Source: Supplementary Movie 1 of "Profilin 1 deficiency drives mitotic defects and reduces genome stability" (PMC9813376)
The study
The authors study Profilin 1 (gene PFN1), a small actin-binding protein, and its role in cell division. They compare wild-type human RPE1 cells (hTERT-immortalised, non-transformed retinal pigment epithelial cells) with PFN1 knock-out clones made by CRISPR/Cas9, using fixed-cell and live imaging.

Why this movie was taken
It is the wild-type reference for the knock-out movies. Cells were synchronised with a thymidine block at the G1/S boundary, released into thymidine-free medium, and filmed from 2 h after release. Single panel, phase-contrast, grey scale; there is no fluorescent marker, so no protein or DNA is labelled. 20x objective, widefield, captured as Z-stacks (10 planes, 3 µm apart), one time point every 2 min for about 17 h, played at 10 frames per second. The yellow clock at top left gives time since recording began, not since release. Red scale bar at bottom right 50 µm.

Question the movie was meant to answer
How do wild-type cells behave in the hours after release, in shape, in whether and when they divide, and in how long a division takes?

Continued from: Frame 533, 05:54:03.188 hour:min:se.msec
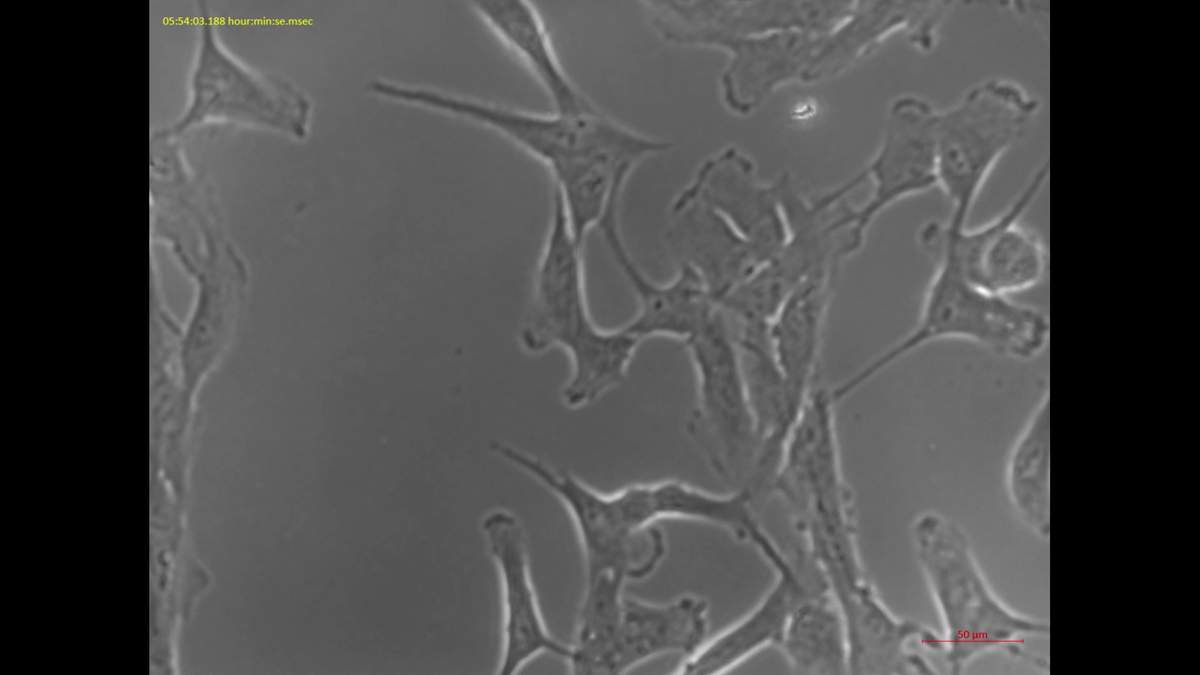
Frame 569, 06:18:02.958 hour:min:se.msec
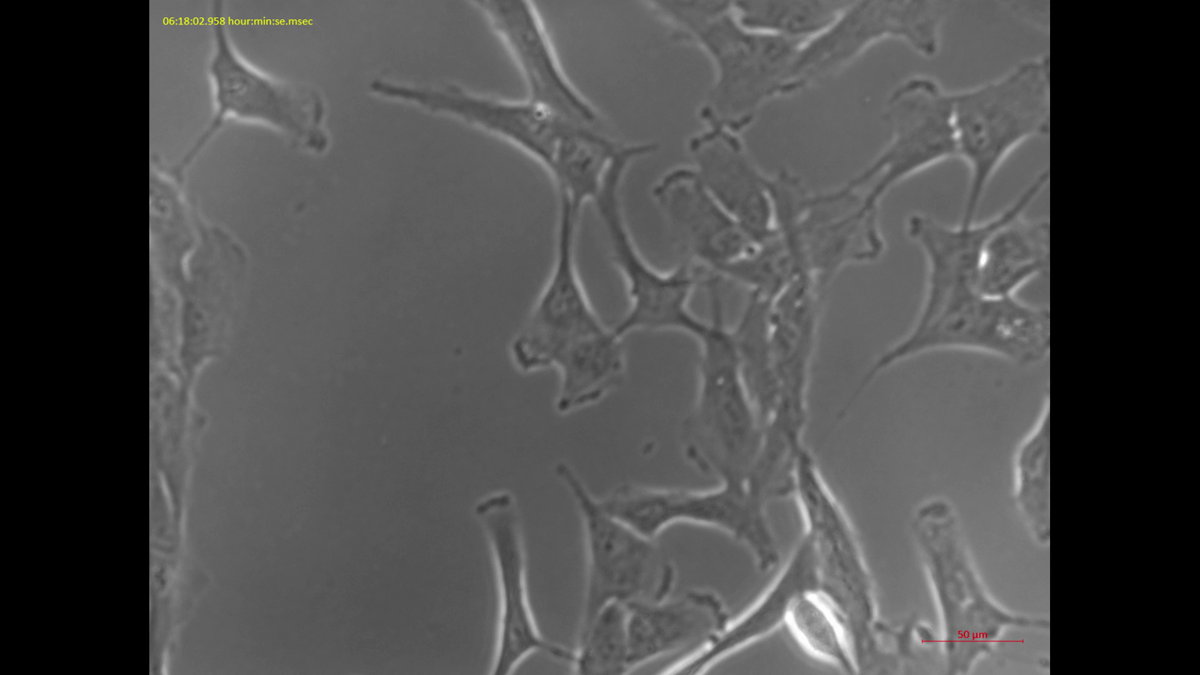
A ninth cell is probably entering mitosis, at about 8 h after release, when more of the released cohort should be leaving G2. Wedged between two elongated neighbours at the lower right, it thickens at about 6 h 02 min into a bright-edged lens and becomes a plumper oval by 6 h 18 min. Its tethered ends probably resist rounding, as in the eighth division. No furrow is visible about 16 minutes in, still within the earlier range, so mitosis remains unproven.

The daughters from the eighth division resume interphase behaviour. Their lower right process lets go and shortens by about 6 h 02 min, and a boundary with the left neighbour becomes distinct. That neighbour withdraws its long leftward process by 6 h 06 min, then extends a shorter spike.

The tether from the right-hand group to the tall cell lets go at the tall cell's end by 6 h 18 min. It remains as a slender tail on the right-hand cell it tapers from, consistent with adhesion failure under tension. Meanwhile the top group extends a process that meets the central cluster by about 6 h 14 min, presumably through actin-driven protrusion.

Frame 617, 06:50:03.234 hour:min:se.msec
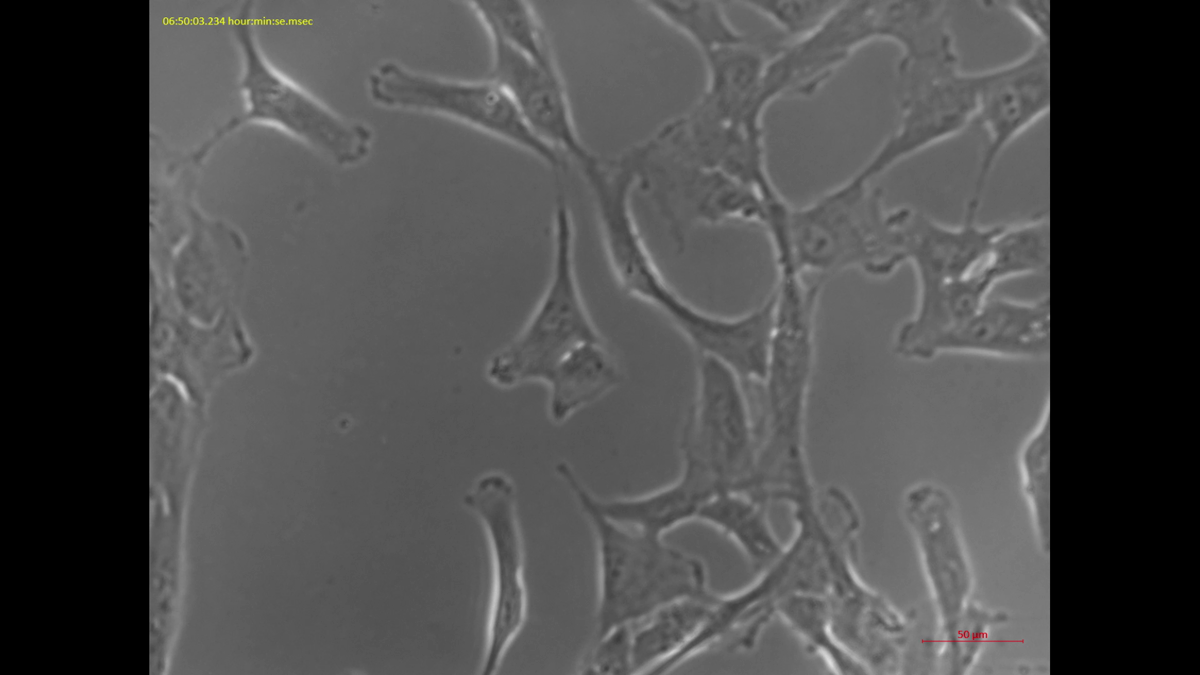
The wedged cell was in mitosis, making this the ninth observed division, at about 8 h 20 min after release. It is two bright, rounded daughters by 6 h 20-24 min, roughly 20 minutes after thickening began, matching the earlier timing. The daughters elongate between their neighbours by 6 h 30-34 min. One stays bright-edged at 6 h 40 min, but both are largely flat by 6 h 46 min, so crowding neither blocked cleavage nor obviously delayed respreading. No new cell clearly rounds up.

The right-hand cell that had been tethered to the tall cell pulls in its freed tail, which shortens steadily and is gone by about 6 h 40 min, leaving a short, blunt corner. Actomyosin contraction probably retracts it now that nothing holds its tip. Beside the division site, a ruffled lamella grows from about 6 h 30 min, presumably by actin polymerisation. The top group spreads broadly over the central cluster and reaches the curved cell to its left by 6 h 46-50 min, while the upper left pair's hanging link to the cell below thins to a faint strand, probably under tension.

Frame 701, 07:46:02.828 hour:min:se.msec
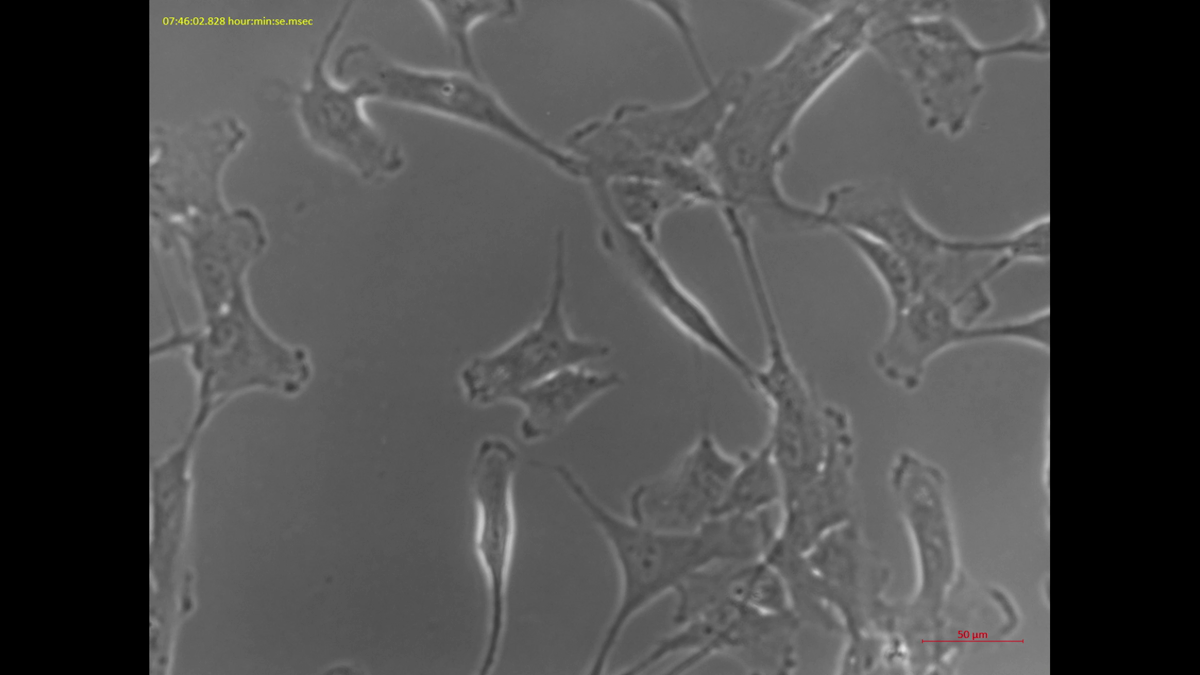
No cell visibly divides in this interval, so none has cleaved between about 8 h 24 min and 9 h 46 min after release, just when more of the released cohort was expected. The synchrony therefore looks loose, though a small field could miss a wave. The long cell at the lower left becomes narrower and brighter-edged, which could be early rounding or only contraction.

The cells mostly trade contacts for new protrusion. The triangular cell beside the cluster draws in its upper process, mostly between 7 h 28 min and 7 h 38 min, leaving a faint thread, and fans out a ruffled lamella to the left. This suggests rear adhesion release coupled to actin-driven spreading at the new front. The curved cell straightens into a spindle, and the tall cell's upper part thins to a tail, as expected of cells under tension between two anchors.

The upper right cell likewise withdraws its long link between 7 h 18 min and 7 h 28 min, becoming blunt and ruffled. The left-edge group advances about 30 µm into open space.

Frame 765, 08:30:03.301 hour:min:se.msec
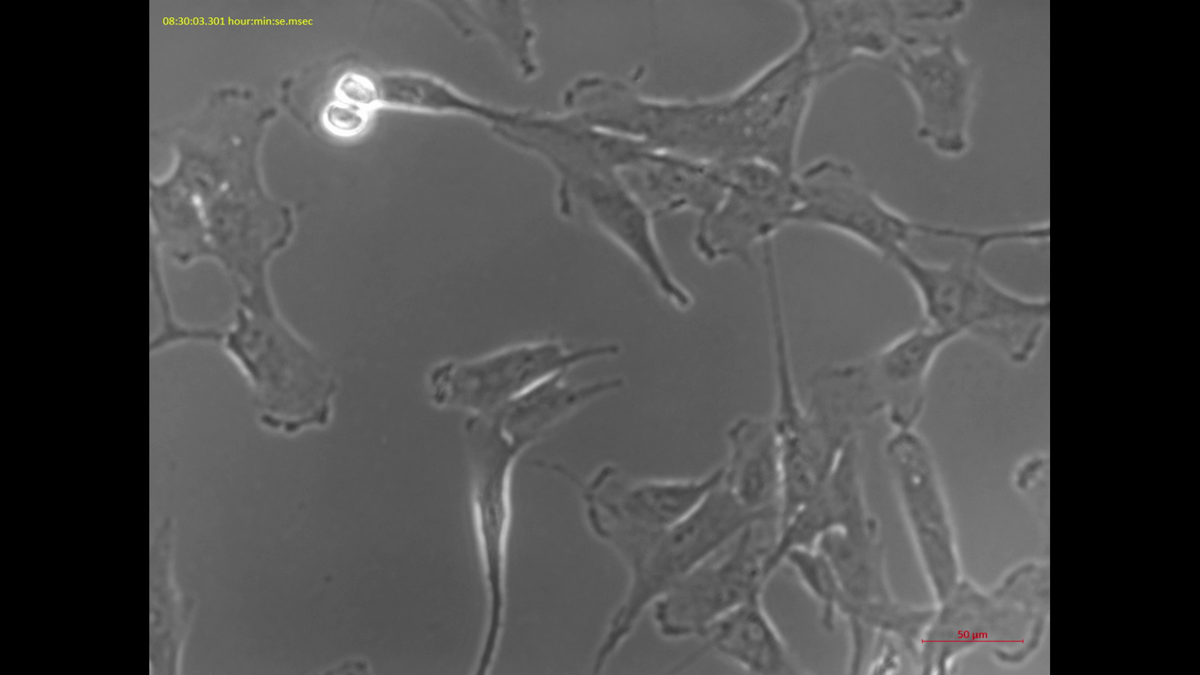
A tenth observed division begins and cleaves, about 10 h 30 min after release, ending a two-hour gap that further supports loose synchrony. The upper left cell is still flat at 8 h, draws in its margins and thickens by 8 h 08 min, is a sphere by about 8 h 20 min and two bright daughters by 8 h 30 min. Rounding to cleavage therefore took about 22 minutes, as in earlier divisions. Each daughter holds a compact density, probably chromosomes, and they separate roughly along the mother's long axis.

The lower left cell stays narrow and tethered for the whole 44 minutes, so my suggestion of early rounding now looks unlikely. It extends its tip to meet the pair above by about 8 h 22 min.

The spindle-shaped cell's lower end lets go and recoils about 50 µm between 8 h 22 min and 8 h 30 min, supporting the idea that it was under tension. The upper cell of the pair draws in its upward spike more gradually, losing it by about 8 h 22 min, presumably through slower adhesion turnover and actomyosin retraction.

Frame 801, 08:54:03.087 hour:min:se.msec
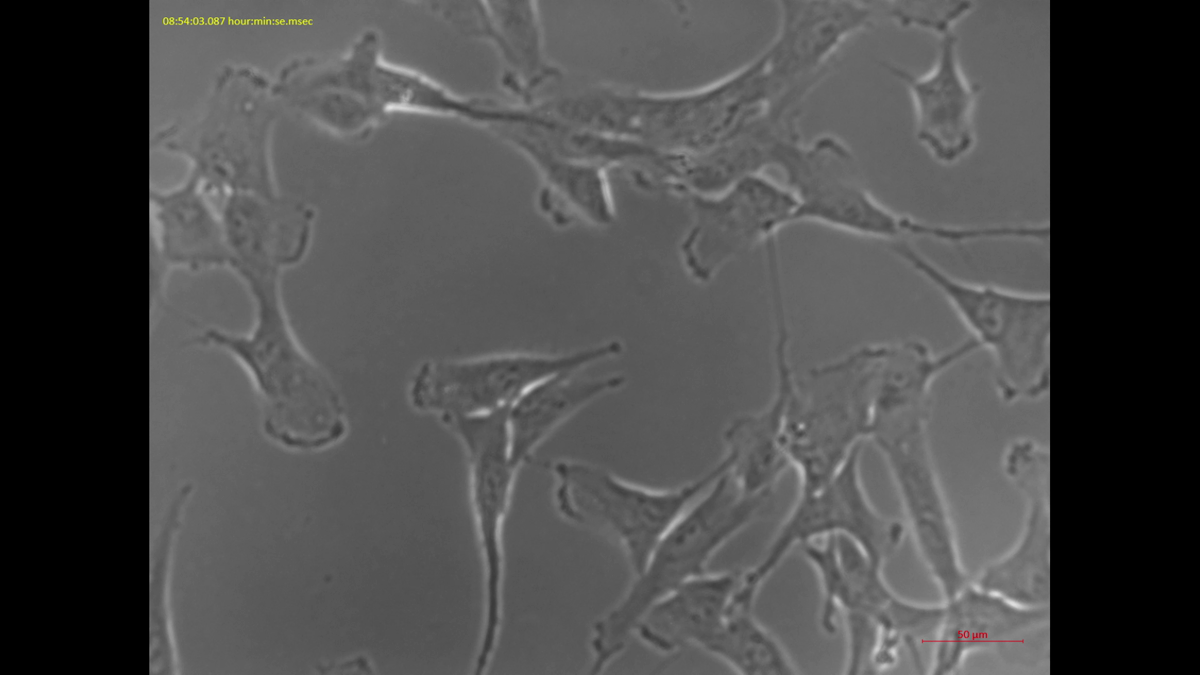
The tenth division ends with both daughters flattening back to interphase shape by 8 h 50-54 min, about 20-24 minutes after cleavage was seen, matching earlier pairs. No other cell clearly rounds up. The lower daughter starts first, thinning by 8 h 38 min while its sister is still a bright sphere; by 8 h 42 min both are angular. Since both appear to touch the same neighbour, contact alone does not explain the order, which tempers my head-start idea. They extend a pointed process upward and a lamella leftward that meets the left-edge group by 8 h 54 min, presumably as cortical tension falls and actin protrusion and adhesion resume.

The central cell pointing into open space withdraws its tip by about 55 µm, mostly before 8 h 42 min, while a ruffle enlarges on its flank. This steady retraction suggests actomyosin contraction with progressive adhesion release, alongside new protrusion. The upper right cell's broad link shrinks to a thin process, and the right-edge cell's contact with the lower cluster likewise narrows to a tether, probably under tension.

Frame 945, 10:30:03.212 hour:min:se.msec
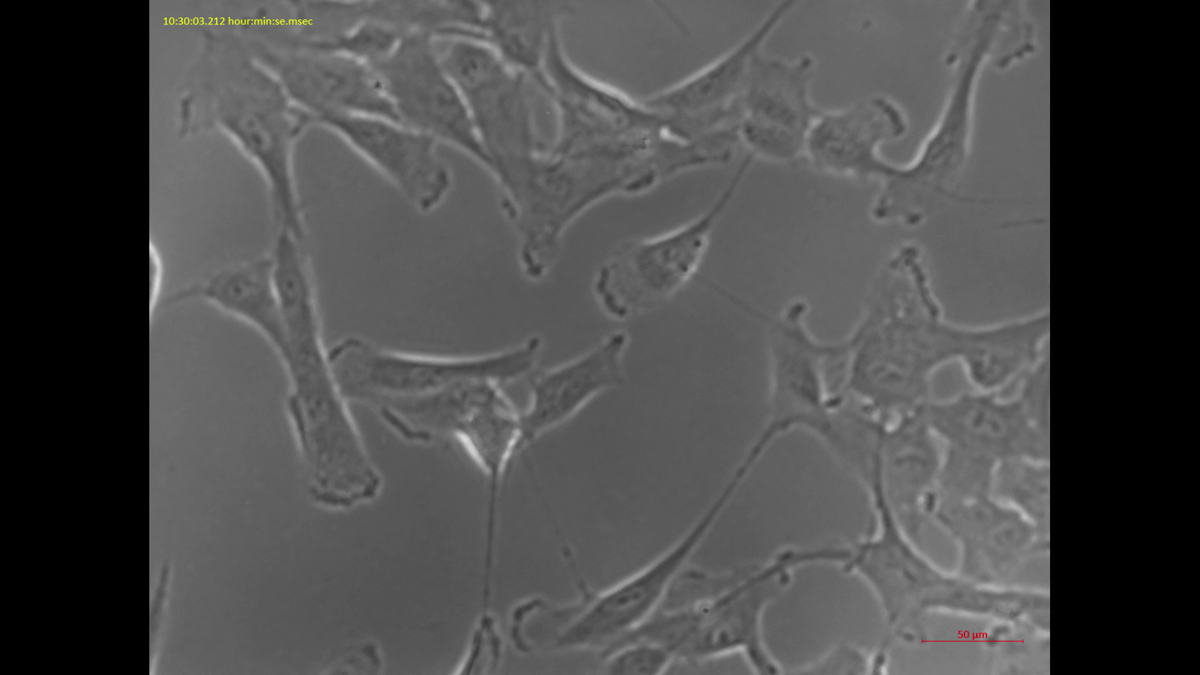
No cell in view clearly divides for two hours after the tenth cleavage, to about 12.5 h after release, although 16-minute sampling should catch most rounding-to-respreading sequences. The divisions remain scattered rather than gathered in one wave. A bright convex margin at the left edge and a compact, bright-edged body in the central group could be early rounding, but neither shows a furrow.

Migration dominates. The upper central cell that withdrew its tip drives a new ruffled front about 30 µm into open space, probably powered by actin polymerisation. Nearby, a cell leaves the upper group from about 9 h 26 min and crawls away, trailing a thin process behind its ruffled front. The triangular cell reaches the central group by 9 h 10 min; its rear stretches into a tail, then a faint beaded thread by 10 h 30 min, as expected when adhesions release slowly. The group's upper cell advances leftward while retracting its opposite tip, meeting the left column by 10 h 30 min.

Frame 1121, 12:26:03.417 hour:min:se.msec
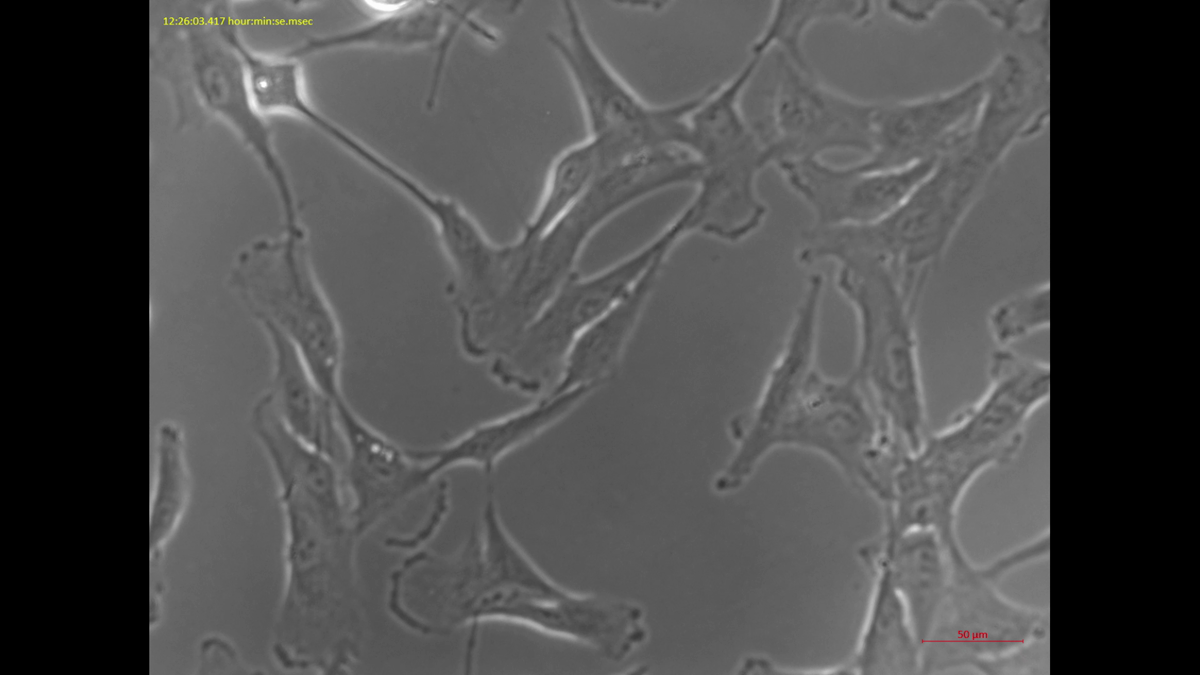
The compact central cell was in mitosis, making this the eleventh observed division: it begins contracting at about 10 h 26 min and is two bright, rounded daughters by 10 h 42 min, about 12 h 42 min after release. By 11 h 08 min both are flat, one in the group and its sister stretched along the retained downward tail, again suggesting that surviving adhesions guide respreading. The left-edge margin fades without a visible furrow, so it remains unresolved.

From about 12 h 08 min a thick, bright body lies at the top edge, mostly cut off, and an upper left cell contracts from about 12 h 20 min into a bright, angular body held by taut processes. Both are probably mitotic entries, but could be contraction.

One neighbour, by contrast, crawls about 60 µm and merges its ruffled front with the central group by about 12 h 08 min, drawing its rear into a long process that still ties it to the contracting cell. A lower right cell thickens at 11 h 08-16 min as its leftward bridge tightens; the bridge snaps by 11 h 18 min and the cell flattens undivided, so brightening alone does not mark mitosis. The bridge from the right-hand group to the lower cell then parts between 11 h 28 min and 11 h 36 min and both ends withdraw, presumably through adhesion failure and actomyosin contraction.

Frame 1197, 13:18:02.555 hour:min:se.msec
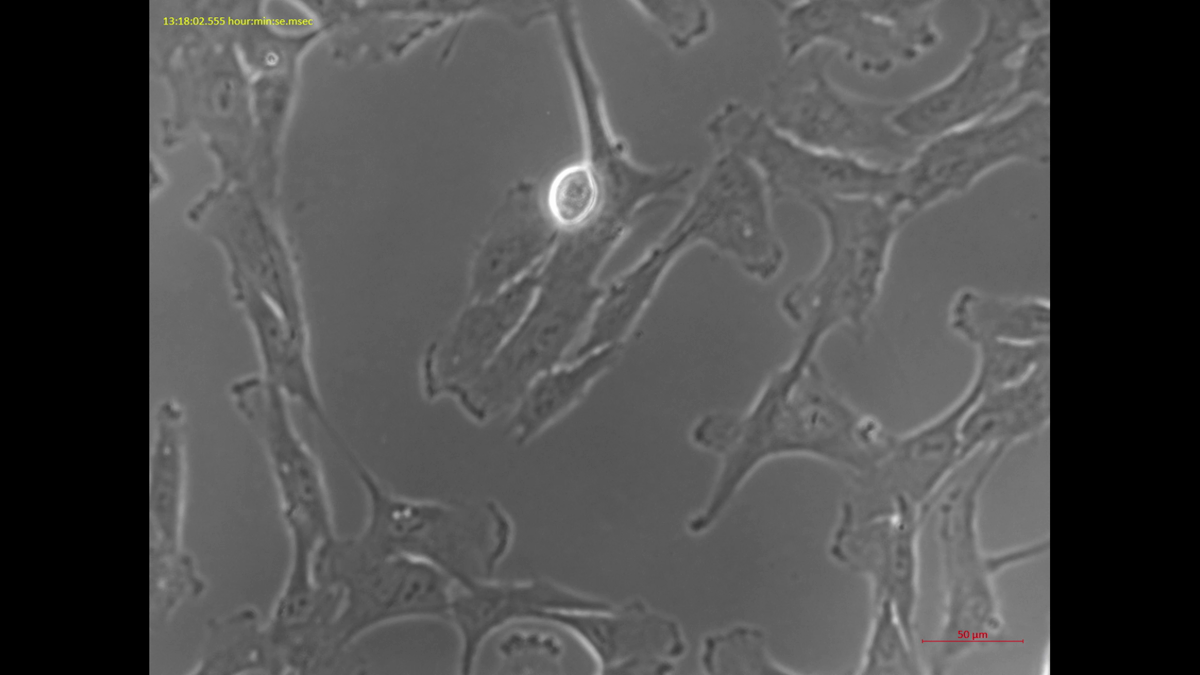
The contracting upper left cell was entering mitosis, and it completes the twelfth observed division by 12 h 44 min, about 14 h 44 min after release. It is a sphere by 12 h 36 min, then two bright daughters, roughly 20-24 minutes after contraction began. One daughter is still round at 12 h 52 min, but both are largely flat by 13 h. The bright body at the top edge becomes two curved, bright outlines at about 12 h 30-34 min and dims by 12 h 42 min, so it probably divided too, though most of it is out of view.

As the upper left cell rounds, the process of about 80 µm joining it to its crawling neighbour thins in the middle and parts between 12 h 30 min and 12 h 36 min. One stub shrinks into the dividing cell and the other into the neighbour, so the link yields between two contracting cells rather than peeling off at one end. Rounding probably added to tension already in it. The neighbour's freed rear becomes a ruffled lamella by about 12 h 52 min.

A central cell thickens by 13 h and is a bright, nearly spherical body by 13 h 18 min, still tethered above while its lower process thins. This is probably another mitotic entry; no furrow is visible yet. Below, the link between the central and lower left groups thins and parts between 13 h and 13 h 08 min, and the central cell withdraws its tip.

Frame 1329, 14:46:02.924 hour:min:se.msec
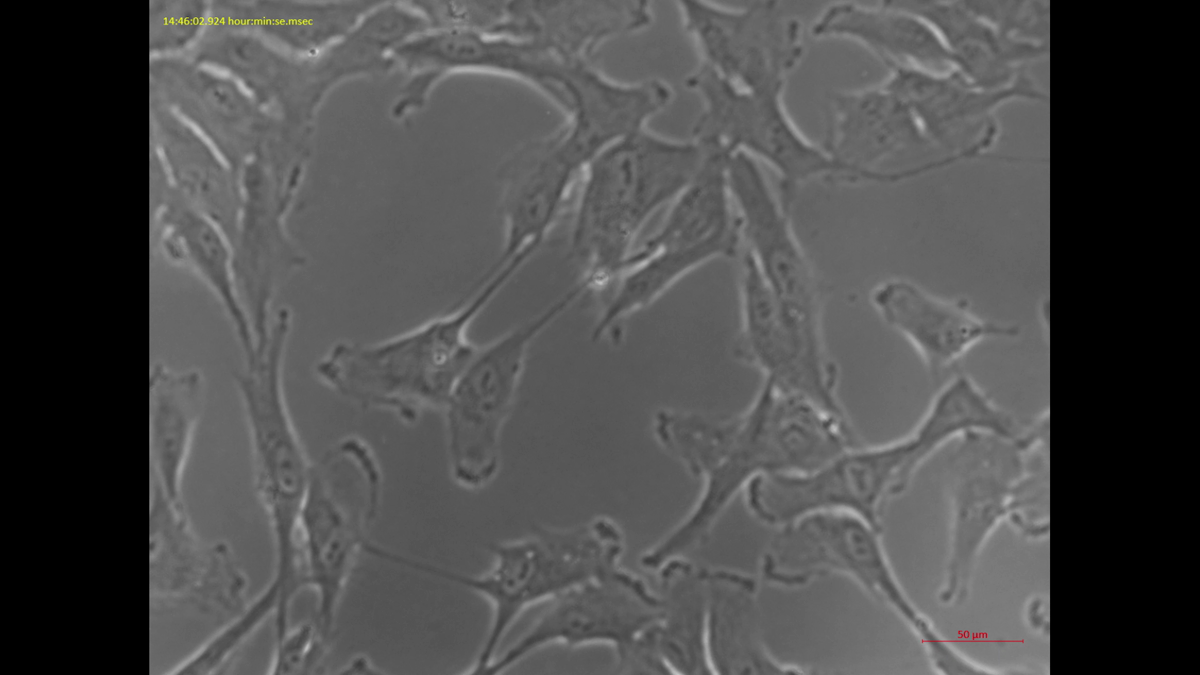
The tethered central cell was in mitosis and completes the thirteenth observed division. Its furrow appears at about 13 h 20 min, some 15 h 20 min after release and roughly 20-24 minutes after thickening began, and two bright daughters are distinct by 13 h 22 min. By 13 h 32 min they are already elongating, one into the retained upper process and the other along its neighbours below. Both are flat by 13 h 46 min, so surviving adhesions probably guided respreading again. No further rounding is clear, and such a late, isolated division adds to the evidence for loose synchrony.

Migration then pulls the central group apart. Its two lower leading cells crawl roughly 35-50 µm into open space behind ruffled fronts, and after about 14 h 02 min their rears thin into long tails. This probably reflects actin-driven advance outpacing rear adhesion release. At the lower left, a broad contact similarly becomes a thread by 14 h 46 min. To the right, two cells align side by side and extend toward the lower cluster, while another crawls free of its neighbours.

